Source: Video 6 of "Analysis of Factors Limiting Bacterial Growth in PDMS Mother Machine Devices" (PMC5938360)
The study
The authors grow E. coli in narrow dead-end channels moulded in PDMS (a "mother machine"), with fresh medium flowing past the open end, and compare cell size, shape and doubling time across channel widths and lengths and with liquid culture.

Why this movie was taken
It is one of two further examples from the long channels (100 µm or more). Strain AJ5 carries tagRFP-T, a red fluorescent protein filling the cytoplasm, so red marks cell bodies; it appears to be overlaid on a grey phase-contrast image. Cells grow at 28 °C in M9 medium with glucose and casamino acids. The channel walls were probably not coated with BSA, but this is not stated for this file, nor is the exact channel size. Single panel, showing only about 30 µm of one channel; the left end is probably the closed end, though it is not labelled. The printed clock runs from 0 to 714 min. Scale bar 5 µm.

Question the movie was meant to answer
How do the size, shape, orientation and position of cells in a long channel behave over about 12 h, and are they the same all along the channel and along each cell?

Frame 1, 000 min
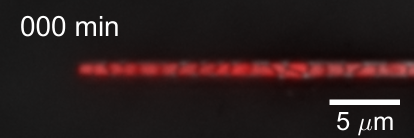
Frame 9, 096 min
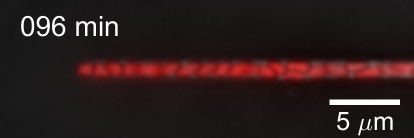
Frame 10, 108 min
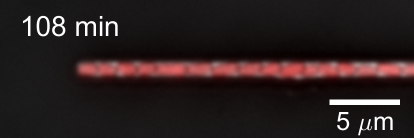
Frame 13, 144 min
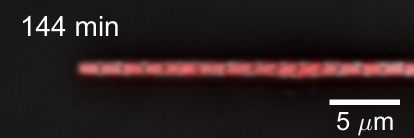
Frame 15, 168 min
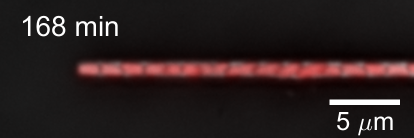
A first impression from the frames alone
Side-by-side packing and bulging recur at one fixed place in the channel, although different cells pass through it. Seen: wedged cells make the file locally wide here at 0 min. A bulge on the same side is visible at 108 min, grows from about 252 to 516 min, and a side-by-side or overlapping arrangement is again present from about 540 to 714 min. In between, both releases carried cells here outward by several µm, so the occupants changed. A stationary speck lies beside the channel close by. Inference: a small defect or soft, wide spot in the PDMS may seed tilting and pairing and act as a catch for the column. The notes explain the bulge only by jammed growth, so part of the outer-half widening may be local geometry. The resolution does not show the wall itself.

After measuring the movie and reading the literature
Bacteria bulge at one fixed channel spot
In one long growth channel, the line of bacteria bulges at a single unmoving spot in all 61 frames, even after jams release and other cells arrive, most likely because one wall is about 0.15 µm out of line there rather than because of the cells.

The cause is not directly tested: nobody imaged this channel empty, and its mould site is not shown. What follows is from one channel, with one clear parallel.

In narrow dead-end channels E. coli should lie in single file. Here the file bulges at one place, 15.5 µm from the closed end, in 61 of 61 distinct frames. One edge stands out by 0.09-0.17 µm, always more than anything in its flanks, and the centre wanders by 0.11 µm SD over 12 hours. Stationary specks and the closed end rule out drift.

The bulge does not appear to belong to particular cells. The column is released twice and the bulge survives both. Each time fewer cells remain inward of it (10 to 8 boundaries), and at the second release displacement rises to 2.4 µm at 11 µm from the end. Cells were not followed one by one through either release.

Pressure is not the whole story. Jamming raises the local excess width from about 0.09 to 0.20 µm, but the lower value remains when liquid gaps have opened further in. Just after release the phase-bright outline bulges about 2 px and the red outline less than 1 px, as a liquid-filled notch would; in frames 13-20, however, the red outline bulges too. In Video 5 liquid is seen directly above cells at fixed steps elsewhere. Of four long-channel movies opened, Video 5 is a clear repeat, Video 7 ambiguous, Video 4 negative and Video 8 untestable. The paper's SEM of other moulds shows small side-wall bumps, which would cast as notches. Lasting wall geometry is therefore the best explanation; a moulded notch, softened PDMS and debonding cannot be told apart.

The rest of the first reader's idea fares less well. Tilt is unusually strong at the spot in the two relaxed periods (93rd-94th percentile) but not in the two jams (75th and 28th), where cells tilt more elsewhere. A seam index flags it in one of four periods, though it misses a pair visible by eye. So seeding of side-by-side packing is possible, not shown. Catching is not supported: slow motion passes through without a step.

The source paper attributes local widening and multi-row packing to pressure. Its Figure 5 and Supplementary Figures 2 and 5 show reversible, cell-associated widening, which these data do not dispute. What is added is small: at this one spot, roughly half of the local excess width at peak pressure remains after release. It is most likely an ordinary device flaw, useful as a caution when local widening is read as pressure.

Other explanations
1) Softened or partly debonded PDMS, or a lasting scar of an earlier jam (about 20%, included in lasting geometry). For: adjacent stationary speck; the bulge grows more than the flanks. Not separable here. 2) Pressure widening alone, the paper's general account (about 8%). For: excess is largest in jams; residual pressure or adhesion in the outer column after release cannot be excluded. Against: one wall, same place, after both releases. 3) Particular cells or a self-perpetuating pair (about 4%). For: cell identity through release is not tracked. Against: fewer cells inward, displacement gradient, fixed centroid. 4) Optics of the specks, drift or processing (about 3%). Against: present in phase and in the summed image, longer than the speck, stationary landmarks.

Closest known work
Nearest: PMC5938360 (source, opened): same device and movie; reports pressure widening with tilted or multi-row cells. Left as new: the site is fixed and survives release in this channel. PMC7576201 (opened, passages): E. coli in channels with designed necks; same that local wall shape acts on cells at fixed places; differs in deliberate constrictions and division time as read-out. PMC9653230 (opened, passages): simulated growing rods, straight walls; width sets column number; no defect. PMC10718426 (opened, passages): single-lane theory, notes parallel lanes in wider channels; no defect. Searches 25-27 and 29-32 returned no report of accidental wall flaws seeding packing, but they cover only titles and abstracts of open papers.

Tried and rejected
Against or inconclusive: tilt index does not single out the site in either jam; seam index 1 of 4 periods and fails on a visible pair. In Video 5 the tilt index at its site is at the 79th-92nd percentile, and its widening is on both walls and partly at the frame edge. In Video 7 only 0.55-0.62 px persists in the early relaxed frames, another site (x≈188) is as large in the jam, and after frame 2 no release lets one test fixedness. Bottom-edge profiles away from the main bulge also correlate 0.82 within the single jam, so persistence without a release proves nothing. First-release displacement aliased. Catch test: no step in frames 12-14; later slow periods too small. Speck as defect marker: near the site in Video 7, none found in Video 5, so not established. Green edges fail in jams. Positive control: the edge measure finds Video 5's visible step and at most about 0.35 px in Video 4 in relaxed frames, 0.65 px in any period. Checks stopped on errors; a check repeats 17.

